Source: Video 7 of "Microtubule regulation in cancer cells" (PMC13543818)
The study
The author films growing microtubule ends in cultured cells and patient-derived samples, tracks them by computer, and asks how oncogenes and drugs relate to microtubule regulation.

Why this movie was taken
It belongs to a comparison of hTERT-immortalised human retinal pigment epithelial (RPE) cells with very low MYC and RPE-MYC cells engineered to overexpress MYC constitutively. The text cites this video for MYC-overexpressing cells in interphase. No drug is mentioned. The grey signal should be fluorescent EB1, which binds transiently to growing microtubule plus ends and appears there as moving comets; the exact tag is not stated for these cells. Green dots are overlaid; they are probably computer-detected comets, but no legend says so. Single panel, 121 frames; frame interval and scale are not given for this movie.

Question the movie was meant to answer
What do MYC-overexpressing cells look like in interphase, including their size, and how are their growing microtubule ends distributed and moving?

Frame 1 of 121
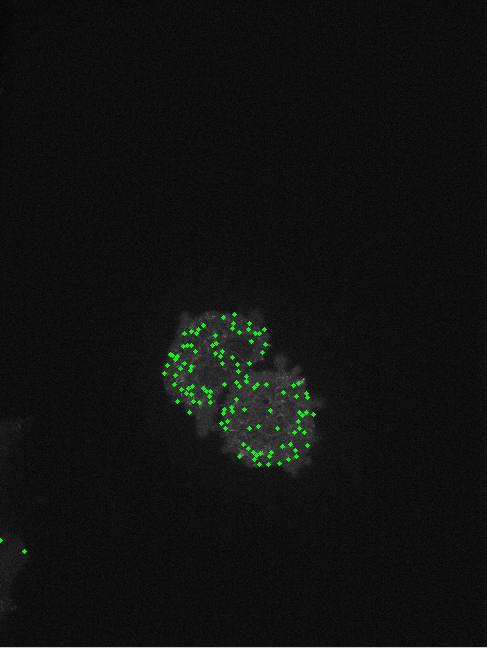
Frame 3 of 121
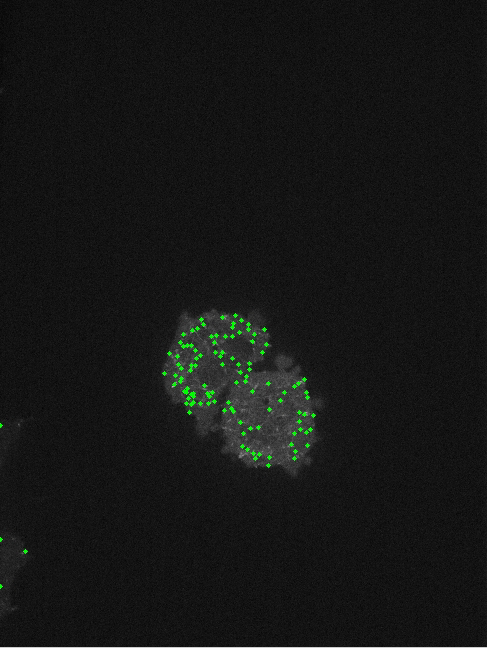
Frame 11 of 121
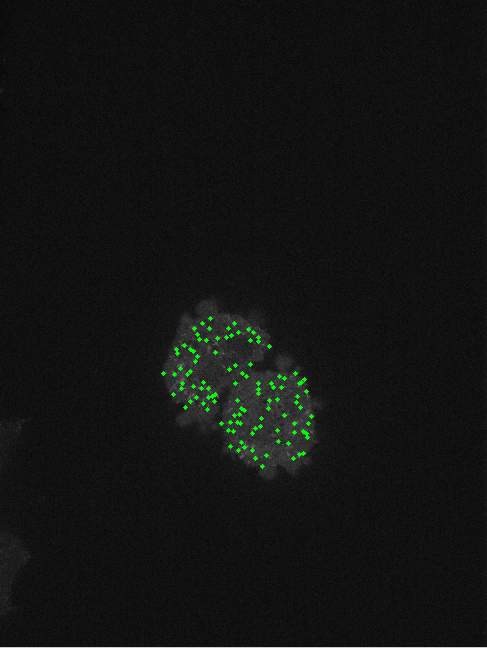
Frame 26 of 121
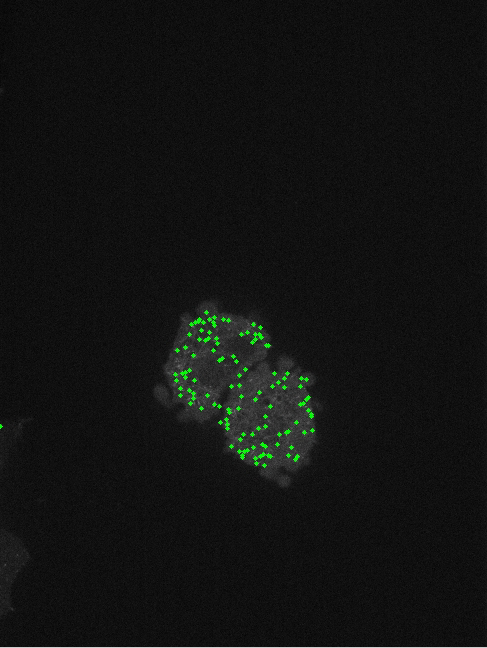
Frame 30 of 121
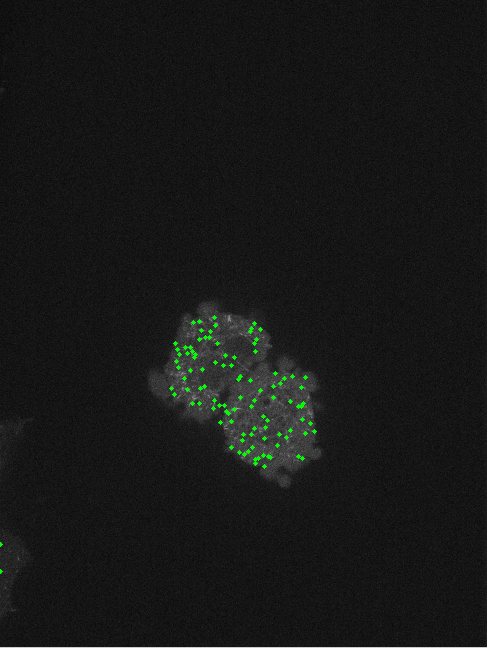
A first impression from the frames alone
Two cortical sites are marked as EB1 detections again and again through nearly the whole movie. In most sampled frames a detection returns to almost the same spot at each site, from the first frames to frame 121 (upper-cell site steadiest at frames 40-83 and again at 102-121; lower-cell site at frames 1-4, 35-40, 59-69 and 99-121). The notes treat fixed detections as isolated short-lived specks; these look like long-lived addresses. One comet cannot last that long if it keeps growing, so successive plus ends may be captured there (cortical capture through CLASP/LL5beta-type complexes or adhesion sites is known in other cells), or EB1 may sit on a stable structure. Both sites lie beside small lasting protrusions, so a local adhesion holding the cortex is possible. A detector bias toward the concave corner at a protrusion base is the main rival.

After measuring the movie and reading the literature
Two edge spots marked repeatedly, but not unusual
In one movie of two rounded, blebbing MYC-overexpressing cells, two spots at the cell edge are marked again and again as growing microtubule tips; one of the two also has clearly raised raw label, but other spots in the same cells are marked as often and are as bright, and surface protrusions do not explain the pattern.

The claim was that two edge spots, one in each of two rounded, blebbing cells, are marked again and again as growing microtubule tips, and that plus ends may be captured there. The tests it needs are: recurrence against a null, raw label without the overlay, comparison with equally marked spots, arrival of comets, link to protrusions, and molecular labels. The last cannot be done with this movie. The comparison with equal spots came out against the claim.

Recurrence is real at 2 of 2 sites. A marker lies within 3 pixels in 76 of 121 frames (lower cell) and 68 (upper cell), against about 30 when whole tracks are shifted. But the best spot anywhere in shifted data reaches 68-87, so picking two such spots from the whole movie is unsurprising. Thirty spots are marked in at least 60 frames; among them the lower site ranks about 4th in raw excess and the upper 19th. Several of the leading ones lie well inside the cell, so neither the edge nor a protrusion is needed.

The raw label supports 1 of the 2 sites. With marker pixels removed and edge fall-off corrected, the lower site exceeds all 200 depth-matched positions, and a neighbouring pixel is the strongest along the margin, with two other margin spots nearly equal. The signal fades and returns, and 21 mostly short tracks touch the site, which suits plus ends using one spot or bundle in turn. Against this, the excess drops from 0.39 to 0.23 away from marked frames, only 2 of 21 tracks clearly arrive, and broken detection of one dwelling end could look alike. The upper site is a dim nub whose two long near-static tracks supply most markers; 23 comparably static tracks exist.

Protrusions do not predict recurrence along the contour, nor in time at the lower site. The upper spike is too small for a fair test, and its few detected frames lean towards coupling. Both raw peaks drift, which excludes a camera-fixed spot.

Other movies opened show metaphase or an organoid. Their interphase neighbours, 2 of 2 measured, also have edge spots beyond chance, so recurrent spots are not peculiar to this movie.

The passages read use this video only for cell size; figure images and supplementary tables could not be opened. Tethering of plus ends at lasting edge patches is established. What is seen here is one EB1-rich edge spot in one cell, in a movie lasting about a minute if the organoid interval applies. Its cause is untested.

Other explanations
1. Ordinary revisiting of busy places plus selection of two spots among many: about 30% for the lower site, 40% for the upper. For: ranks among 30 equal spots, whole-cell null 68-87. Against: place-specific null exceeded; the most recurrent spots of the movie (105, 101, 95) exceed the whole-cell null too, so some spots are more than chance, but not these two.
2. Static EB1-positive structure (paused end, bundle on end, fold): about 20% for the lower site. For: excess never reaches zero, and 0.23 remains far from any marker. Against: variation 0.08-0.73, fluctuation 4th largest of 30 spots.
3. Detector bias to the concave corner at a protrusion base: under 10% for the lower site; against, no relation along the contour and no time coupling, raw excess without markers. Open for the upper spike (12% against 0%, few frames).
4. Camera-fixed spot or codec residue: under 5%; raw peaks drift about 5 px at the lower site and a similar distance at the upper.

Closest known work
PMC4995097 (opened), nearest: in HeLa cells plus ends at the margin are tethered near focal adhesions by CLASP/LL5beta/KIF21A/KANK1 patches, grow about 2.5 times slower there, and patches can be stable for tens of minutes. Same: plus ends lingering at fixed margin places. Different: spread cells with molecular labels and perturbations; here one pair of rounded, blebbing cells with EB1 only. Left as new: only that one EB1-rich edge spot is seen in this cell state; no mechanism.
PMC11217342 (opened): EB3 comets counted at individual labelled focal adhesions, increased by optogenetic KANK1; repeated visits to one site, but adhesions are identified.
PMC4747180 (opened): cortical microtubule capture in SKBr3 cells with tubulin imaging and eribulin.
Abstracts only: PMC1971230 (EB3 at the myoblast cortex), PMC3962350 (Kif4/EB1 and stable microtubules).

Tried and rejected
Loose marker detector that picked up compression blocks, replaced in a check. Protrusion link: none along the contour. Directed arrivals as proof of capture: 2 of 21 tracks, no more than elsewhere. The earlier reading that the lower site stands out as a rare EB1-rich spot: withdrawn after comparison with 30 equally marked spots. Camera-fixed spot: rejected. Same cell state in another movie: not available. Measurement check: in other movies the same recurrence test does detect spots beyond its null, so it can give a positive result.

